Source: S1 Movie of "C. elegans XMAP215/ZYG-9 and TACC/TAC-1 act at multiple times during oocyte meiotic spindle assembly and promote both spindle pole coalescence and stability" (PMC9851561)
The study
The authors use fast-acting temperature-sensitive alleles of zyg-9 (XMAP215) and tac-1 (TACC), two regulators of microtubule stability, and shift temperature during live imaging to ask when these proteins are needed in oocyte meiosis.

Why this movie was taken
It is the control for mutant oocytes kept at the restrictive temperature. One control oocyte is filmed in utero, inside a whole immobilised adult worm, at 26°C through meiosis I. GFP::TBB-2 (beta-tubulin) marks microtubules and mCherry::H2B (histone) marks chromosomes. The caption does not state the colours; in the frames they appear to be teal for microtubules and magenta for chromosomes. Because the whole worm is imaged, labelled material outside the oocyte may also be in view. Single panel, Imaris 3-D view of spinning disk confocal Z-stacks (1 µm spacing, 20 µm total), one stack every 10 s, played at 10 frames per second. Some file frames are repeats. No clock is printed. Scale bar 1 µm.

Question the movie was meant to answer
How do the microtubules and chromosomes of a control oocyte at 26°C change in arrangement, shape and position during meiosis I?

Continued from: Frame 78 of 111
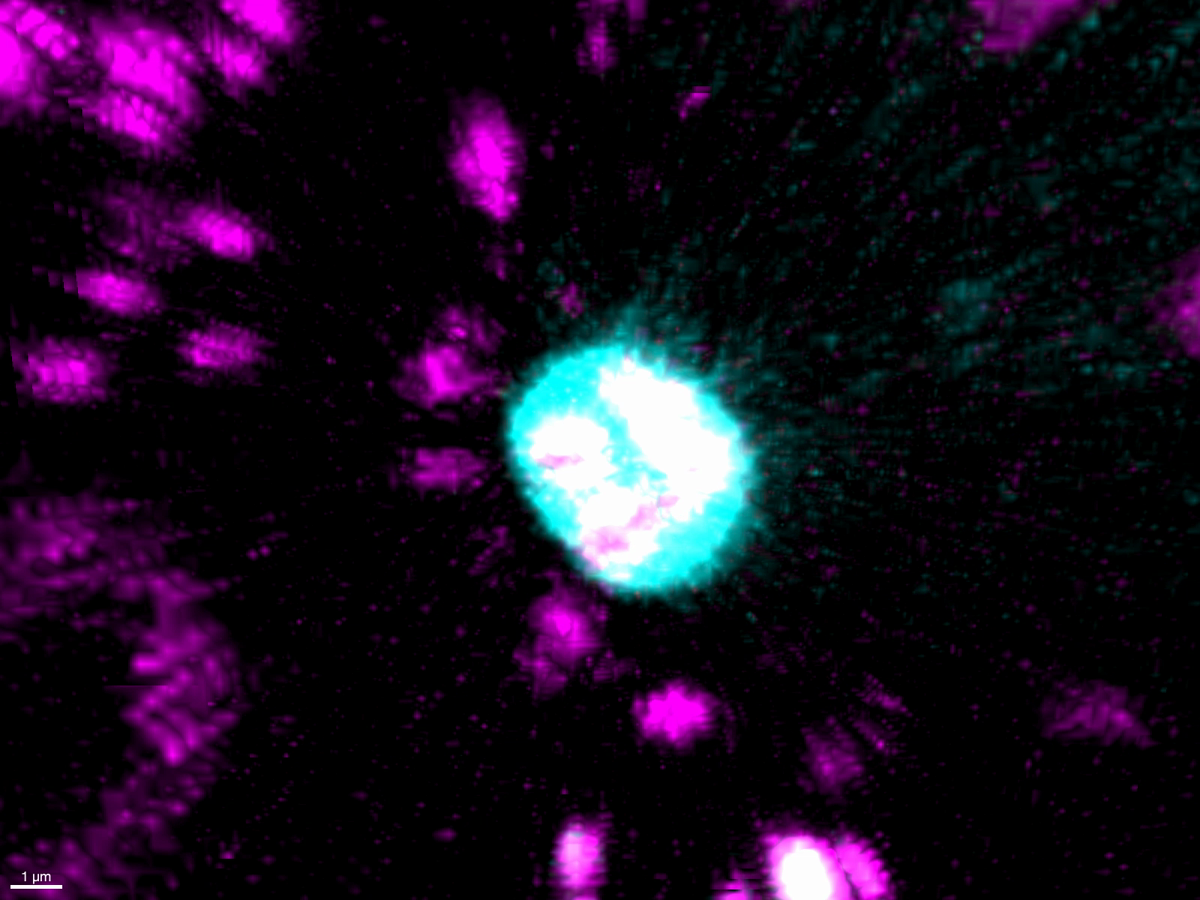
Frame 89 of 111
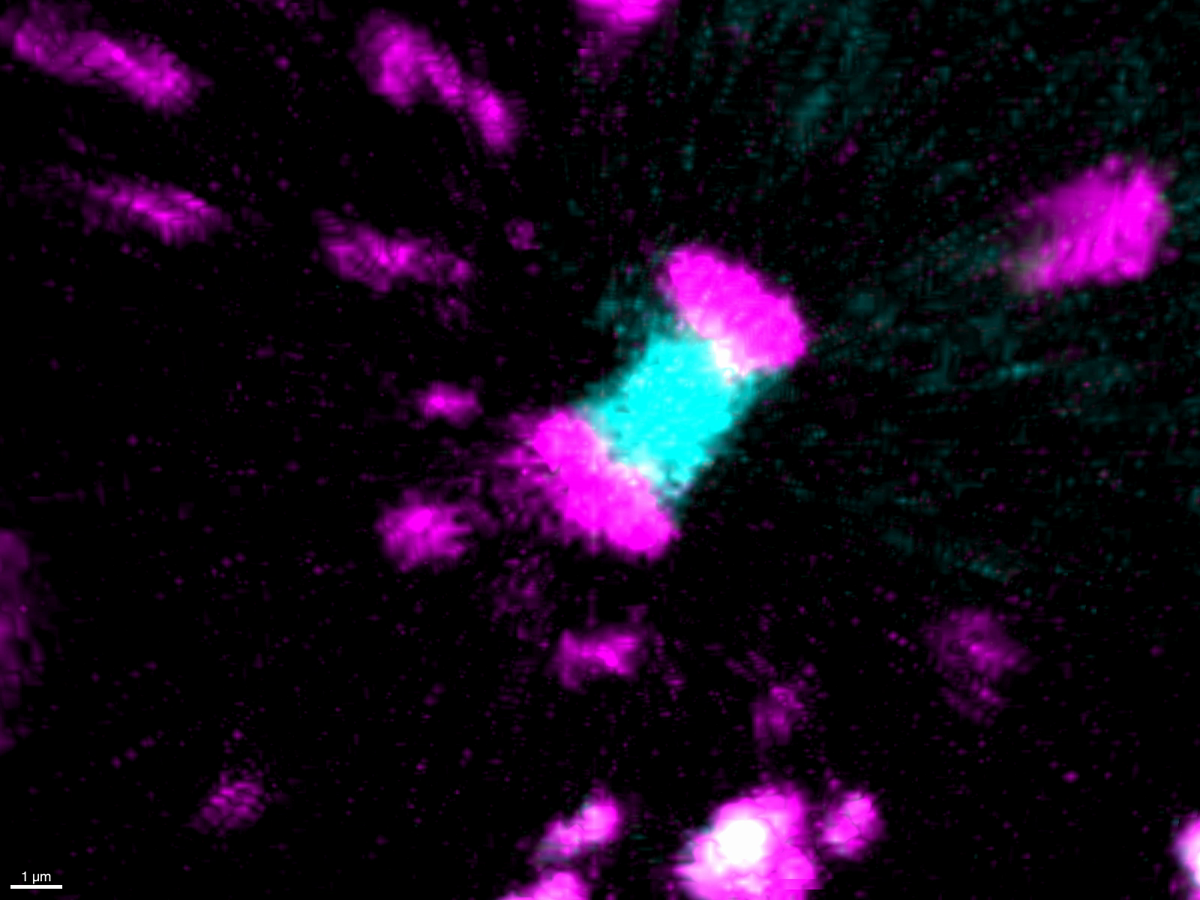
The oocyte is in anaphase I: its homologs have separated into two compact sets, confirming the gap I called tentative. The two smaller masses merge into one plate facing the larger one. The distance between set centres grows from about 2 to 2.8 µm in the first 40 s, then fastest over the next 20 s, to about 4 µm, and reaches 4.3 µm over the last 20 s. The peak rate is about 0.6–0.7 µm per 10 s, though a slight tilt could affect these lengths.

Tubulin fades from the chromosomes' outward faces and remains between them, where the array narrows to about 2.5–3 µm. The oocyte is therefore probably losing its polar microtubules and keeping a central spindle. In other work, central spindle microtubules push C. elegans oocyte chromosomes apart and poles are largely dispensable [PMC5684144], which fits the outward motion here without obvious poles to pull.

No chromatin clearly lags between the sets. A small, weak histone signal on the flank of the array stays put like the outside nuclei, so it is probably one of them. The set nearer the surrounding nuclei is probably the one bound for the polar body, but no cortex or extrusion is visible.

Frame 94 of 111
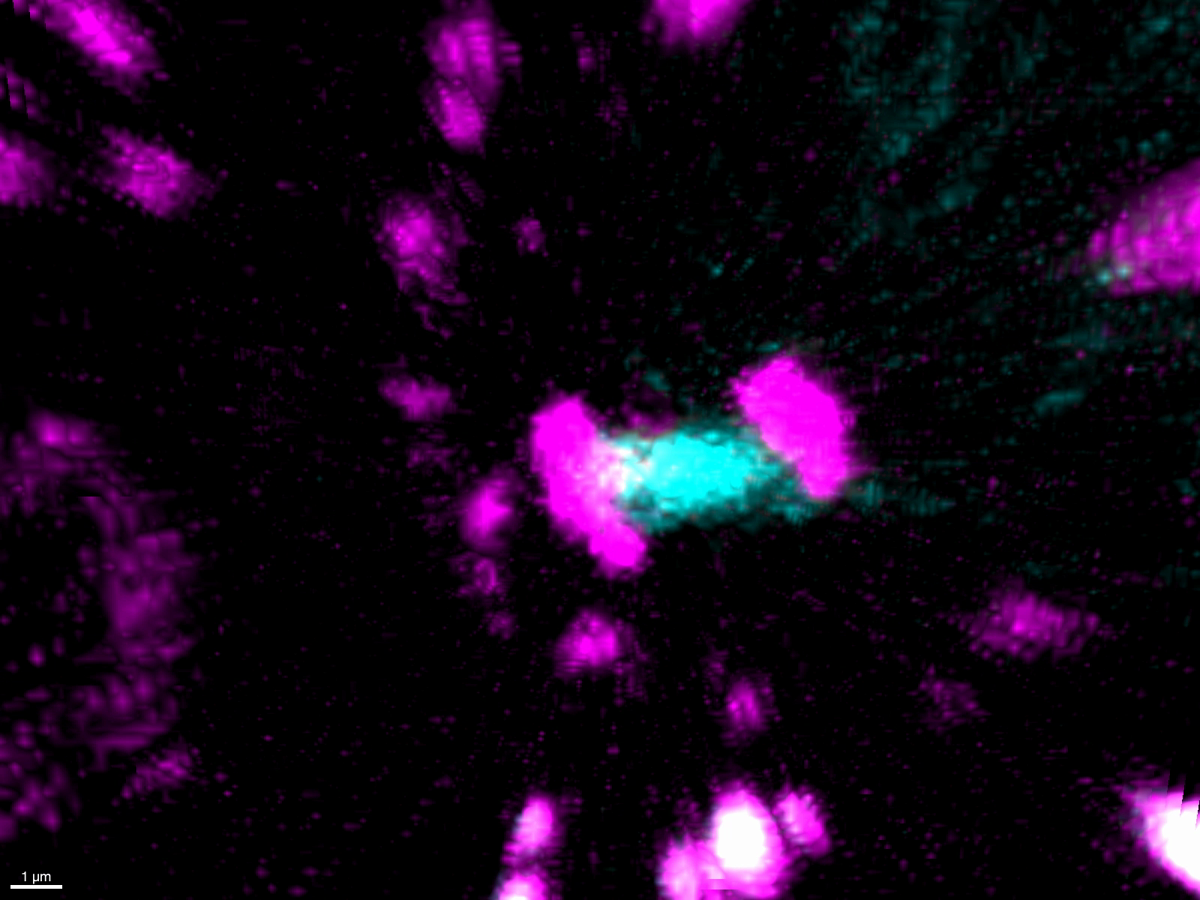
The oocyte pauses the outward movement of its homolog sets while the spindle between them swings and thins. Over about 40 s the set centres stay close to 4 µm apart, between 3.9 and 4.3 µm. Their axis meanwhile turns by roughly 35°, and some tilt into depth could shorten the apparent distance and mask slow separation. The set nearer the surrounding nuclei barely moves, whereas the other swings about 2.5 µm around it, and after the first step those nuclei shift little. This favours motion within the oocyte over tissue drift, and fits an outer set held near the cortex, as expected for the future polar body. Cytoplasmic flow or cortical contraction may be moving the inner set, though neither is visible.

The chromosome plates turn less than the axis, so they no longer face each other squarely. The central microtubules narrow to about 2 µm and dim beside the inner set, with the strongest tubulin staying in the middle. Trimming of the bundle toward overlapping microtubules at the midzone is plausible, but tilt could contribute. Polar body extrusion isn't visible.

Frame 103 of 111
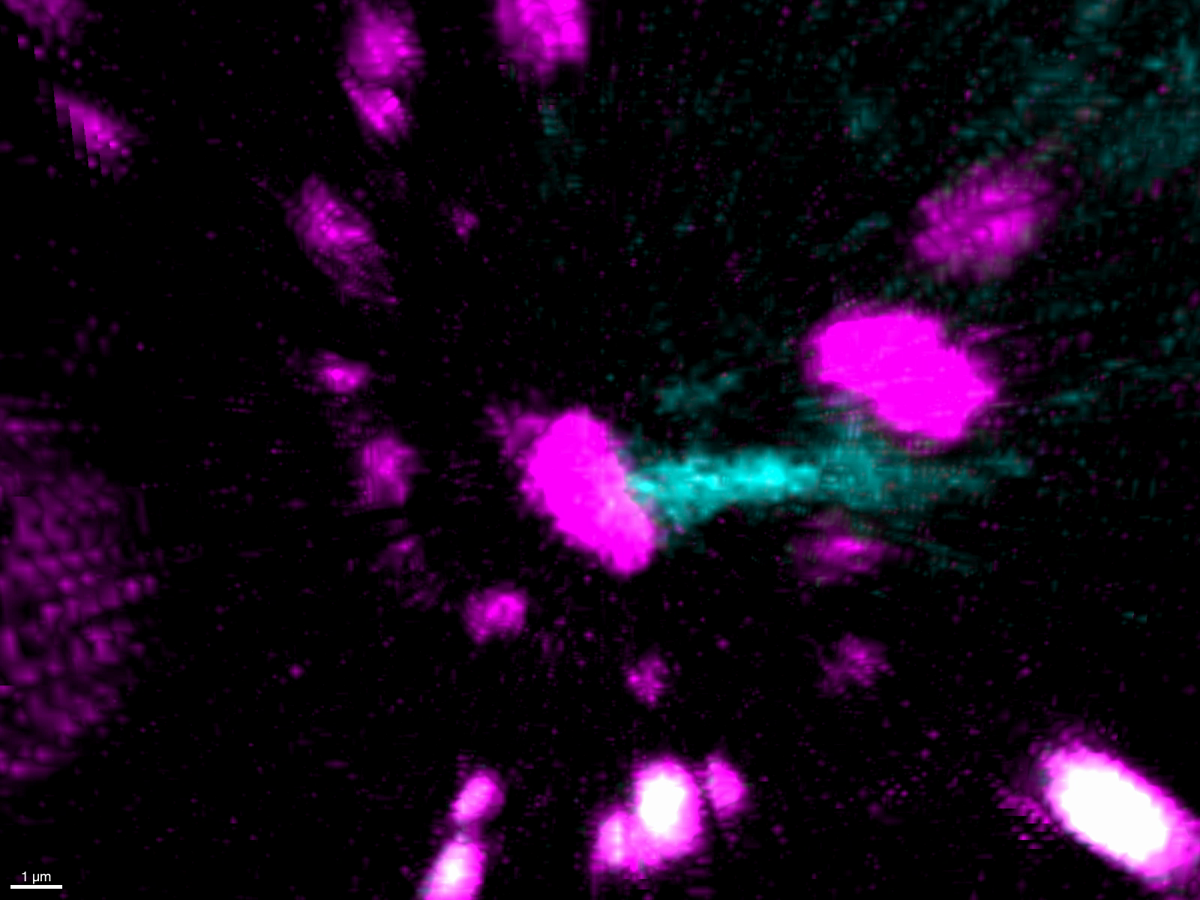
The oocyte is driving its homolog sets apart again after the pause. Centre-to-centre distance grows from about 4.3 to 5.7 µm over successive stacks, then reaches roughly 6.6 µm in the last step. That final jump comes as the outside nuclei also shift, so tilt or tissue movement may contribute. The outer set stays nearly in place while the inner set moves toward the oocyte interior, as expected if the outer one is held near the cortex.

Between them, the central spindle stretches and narrows from about 2 to 1 µm, dimming overall. In other work, the elongating microtubule array between separated homologs drives anaphase B in C. elegans oocytes [PMC10775986]. Sliding of overlapping microtubules, with loss or bundling of others, is a likely cause; a closing polar body ring could also squeeze the bundle, but no membrane or ring is labelled. Finally, weak tubulin splays past the inner set, which lies off the bundle's axis, perhaps because that end is loosening. Polar body separation isn't established.

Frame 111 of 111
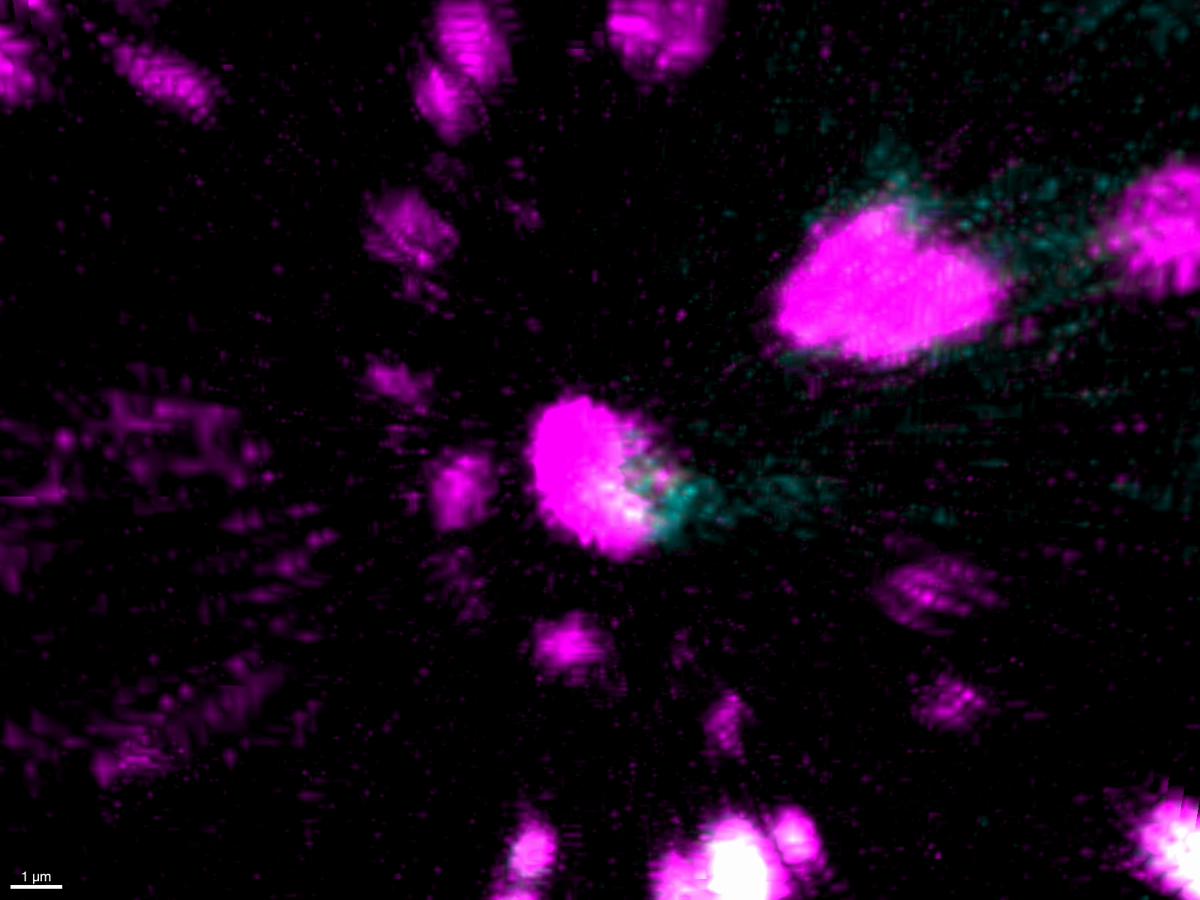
The oocyte is dismantling its central spindle, as expected at the end of anaphase I. Over about a minute, centre-to-centre distance between the homolog sets holds at about 6.6–7.2 µm, so the last jump in separation persists and was probably mostly real. Meanwhile the microtubule bundle loses tubulin stepwise. Its inner end frays and loses contact with the inner set, supporting the loosening I suspected; the middle then thins, leaving a dim patch beside the outer set. Net microtubule disassembly is likely, since the histone signal stays strong, although movement in depth could add some dimming.

The inner set widens abruptly, to about 4 by 3 µm in the first 10 s step, shifts further sideways and later looks lobed. So sudden a change fits a chromosome plate turned toward a face-on view better than gradual decondensation, though some loosening before meiosis II could add to it. Faint tubulin appears at its edge, too weak to call a new spindle. The outer set stays compact and nearly in place, fitting polar body fate, but without a membrane marker extrusion remains unproven.

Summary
The oocyte segregates its bivalents without centrosomes, first organising microtubules around chromatin and later using those between the separating homologs. Times count only distinct stacks at 10 s each, leaving out repeated frames, and assume no stack was dropped.

At the start, the bivalents are scattered and tubulin is weak. A microtubule cage outlines them within about 40–70 s and is bright by frame 15 (about 1.5 min); it appears near its full 12–13 µm span, then deforms and rebounds, probably during ovulation. Two broad, unequal ends appear by frame 31 (about 3.5 min), and by frames 52–55 (about 6.5 min) a bipolar spindle about 9–10 µm long holds bivalents across its middle. The spindle then shortens, to about 8 µm at frame 60 and 6 µm by frame 72 (about 9 min), as its chromosomes crowd together. During this shortening its axis turns by about 60° over 40 s (frames 63–67). Two chromosome sets are suspected at frame 78 (about 10 min) and clear by frame 89 (about 11 min), 4.3 µm apart, with microtubules between them. After a pause of about 40 s they reach about 7 µm by the end (about 14 min), while the central spindle thins and disassembles. The outer set is probably bound for the polar body.

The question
The movie answers it mostly, but not completely. Microtubule arrangement is clear: a cage (frames 15–25), broad opposed ends (31–40), a bipolar spindle (52–55), a compact array (67–72), then a central spindle that thins and is nearly gone (89–111). Chromosome arrangement is clear at the main stages: scattered, aligned (52–55), crowded (72), then two separated sets (89 onward).

Shortening is well supported, because the projected length falls steadily and the spindle never lengthens again before the sets part. Rotation is likely: bivalents and spindle turn together, the bivalents keep the new direction, the homologs later separate close to it, and the surrounding nuclei and oocyte cytoplasm stay on their own sides. Some whole-oocyte movement and tilt in depth remain mixed in, and overlap and saturated signal hide the exact start of anaphase between frames 72 and 78. Nuclear envelope breakdown, the cortex and polar body extrusion are unmarked. One oocyte gives no measure of normal variation.

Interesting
First, some homologs seem to face along the future spindle axis at frame 40, while the poles are still loose. In other oocytes bivalent orientation goes along with spindle bipolarisation [PMC10329006], so lateral microtubule bundles might orient bivalents as soon as an axis exists, before poles mature. Confidence is moderate to low because of projection; marking poles and bivalent ends, with quantification in 3-D, would test it.

Second, anaphase separation pauses near 4 µm (frames 89–94) before resuming, with mainly the inner set moving. Cortical anchoring of the outer set and a second phase of microtubule sliding could explain this. The asymmetry is fairly convincing, since surrounding nuclei hold still; the pause is less so, since the axis swings 35° at the same time and tilt could create it. A membrane marker, 3-D tracking and photobleached marks on the central spindle would separate sliding from drift.

Third, the central spindle loses contact with the inner set first, leaving tubulin beside the outer set (frames 103–111). Its ends may be disassembled unequally, or the polar body ring may protect one side. Confidence is moderate; imaging a midzone protein and the ring, then blocking ring closure, would test this.

